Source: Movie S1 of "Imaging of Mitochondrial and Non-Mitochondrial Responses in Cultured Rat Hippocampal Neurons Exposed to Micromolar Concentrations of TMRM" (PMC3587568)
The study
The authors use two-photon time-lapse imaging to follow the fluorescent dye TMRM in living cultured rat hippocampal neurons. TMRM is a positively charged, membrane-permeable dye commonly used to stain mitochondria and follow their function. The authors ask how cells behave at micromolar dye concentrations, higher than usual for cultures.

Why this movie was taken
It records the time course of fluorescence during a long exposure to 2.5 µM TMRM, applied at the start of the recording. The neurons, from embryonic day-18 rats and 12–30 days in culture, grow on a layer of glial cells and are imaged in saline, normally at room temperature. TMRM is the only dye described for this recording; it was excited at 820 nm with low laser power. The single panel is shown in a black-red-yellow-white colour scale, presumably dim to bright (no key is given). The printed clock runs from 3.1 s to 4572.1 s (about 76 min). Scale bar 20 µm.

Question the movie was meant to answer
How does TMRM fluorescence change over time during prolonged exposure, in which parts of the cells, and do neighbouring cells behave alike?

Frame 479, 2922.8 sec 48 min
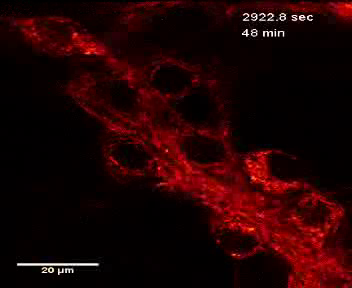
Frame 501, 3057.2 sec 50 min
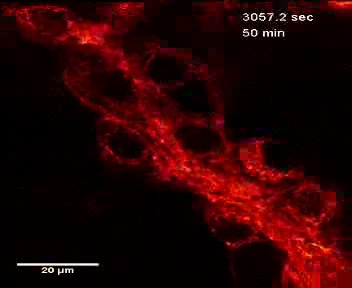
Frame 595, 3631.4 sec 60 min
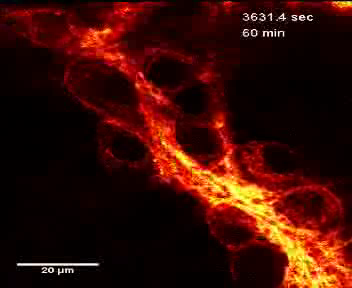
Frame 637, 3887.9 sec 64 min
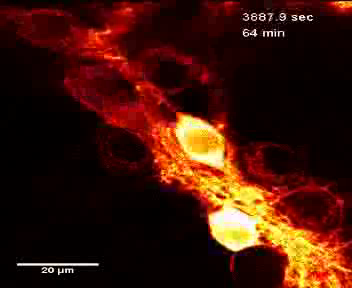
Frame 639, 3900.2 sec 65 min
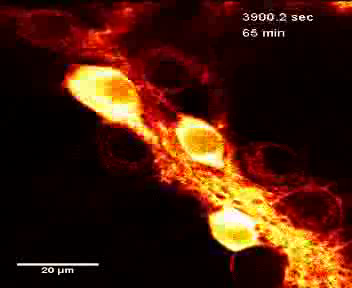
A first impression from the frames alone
The strand brightens gradually some 20 min before somata jump in seconds: two modes of response side by side. Seen: from 41-43 min the mid-strand rises smoothly. A compact patch below the crescent neuron becomes hottest at 52-56 min, and brightness then covers most of the middle and lower strand by 58-60 min while adjacent somata stay dark or fade. Somata later change within about 12-24 s. Inference: many small compartments could depolarise one by one and average into a smooth rise, or the strand could be mainly glia with different uptake and dequenching. The compact patch may be a glial cell body or a dense bundle crossing. Nothing in the frames identifies the cell type.

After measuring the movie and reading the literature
Neurites brighten gradually before cell bodies flash
During long exposure to a mitochondrial dye, a bundle of apparent nerve-cell processes brightens over about 20 minutes before eight neighbouring cell bodies flare within seconds, a sequence the authors already describe for this same movie.

Untested first: this movie has no cell marker, no focus record and no lifetime data, so the cause of the slow rise cannot be settled. My step-size test is undecided.

What is seen is clear. The first reader described a strand that brightens slowly while the cell bodies beside it stay dark, then cell bodies that flare. In 5 of 5 strand regions the signal rises 4-10 fold between 39 and 63 min, starting at about 46-48 min by the 10% mark. Over the same time 7 of 8 cell bodies change little (0.74-1.27 fold). The eighth, which touches the strand, rises 1.9 fold. Then 8 of 8 jump at separate times from 3863 to 4266 s, six within about one 12-s decoded frame.

Could the smooth rise be many small jumps? The largest 24-s step carries a median 23% of a strand pixel's rise (28% after the field shift), against 76-109% in 8 of 8 cell bodies. That rules out one jump per resolved spot. But a simulation with three to five unsynchronised jumps per spot gives 31-25%, the same as the data. A graded rise and a few hidden jumps therefore cannot be told apart. Brief fibre-shaped flashes ride on the rise and reverse.

Is it focus? At 3057 s the field moves by about 10 pixels at several places, together with a codec refresh. It supplies 28% of the upper strand's rise and 18% of the patch's, but at most 5% in the middle, lower and bottom strand, which double before and again after it. Slow focal drift may add a little.

Also against a simple picture, a bright object at the top-right edge rises earlier and then fades to half. It is unidentified, as is the compact patch.

The strand is probably neuronal processes (about 80%): it is fibrous, flickers along fibres, and the authors label it so. Their statement that glia did not respond concerns the abrupt increase, so it is only indirect support. Both other movies start after staining and cannot test the onset.

The source paper already reports this. Its Results say the large increase 'was usually preceded by a gradual increase in fluorescence in neurites', citing this movie. The legend describes 'labeling and flickering of the processes (40-60 min)' before the cell bodies brighten. Fig. 2 shows the bright strand and plots a process climbing from about 48 min. The nearest separate paper opened compares dendrites and cell bodies under NMDA and finds no dendrite lead.

The observation is sound and already in print for this very recording; interest is low.

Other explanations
1. Many small compartments jump separately and average to a smooth rise (first reader). Not excluded: 3-5 jumps per spot reproduce the measured 0.23-0.28, and 14.5% of post-shift pixels have over half of their rise in one step. Against: the clearest abrupt events are flashes that reverse; one jump per spot gives 0.88, which is not seen. About 0.35.
2. Strand is mainly glia. For: neurons sit on glia; no marker. Against: fibrous shape, flicker, authors' labelling. About 0.1. The compact patch may be glia or a bundle crossing: cannot tell.
3. Focus or field shift. Real at 3057 s. Against as main cause: mid, low and bottom strand double before it, double again after it, and step -1 to 5% at it; cell patches drift at most 1.3 px over the block before it. Slow z drift has no record and may add. About 0.05.
4. Display or laser change. Against: 7 of 8 soma ROIs stay at 0.74-1.27x while 5 of 5 strand ROIs rise at least 4x. Under 0.02.

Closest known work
PMC3587568 (source, opened): same finding, same movie, in text, figure and legend.
PMC4547083 (opened in passages): cortical neurons, rhodamine-123 in quench mode under NMDA. Same: soma and dendrite compared by dye unquenching. Differs: slow first phase in both regions, the larger second phase weaker in dendrites; no neurite lead; trigger is NMDA.
PMC9313431 (abstract opening only): abrupt mitochondrial depolarisation with delayed Ca2+ deregulation; no neurite lead.
Left as new: only the step-size measurement, which is undecided.

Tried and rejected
My first reading, that the pixel test argues against summed jumps, is withdrawn: the simulation shows 3-5 jumps per spot give the same value. Refocus as whole cause: rejected for mid, low and bottom strand, but it contaminates upper strand, patch and top-left node. Soma swelling from outer radii: unusable because of the shift and strand light. The largest-step peak at 50-52 min (3403 pixels) coincides with the shift, so it is not taken as biology. Direction of spread from the time-to-half map: not claimed, same reason. Strand-wide synchronous flicker: rejected. Six searches (titles and abstracts only) gave no other paper with a neurite-first TMRM rise.

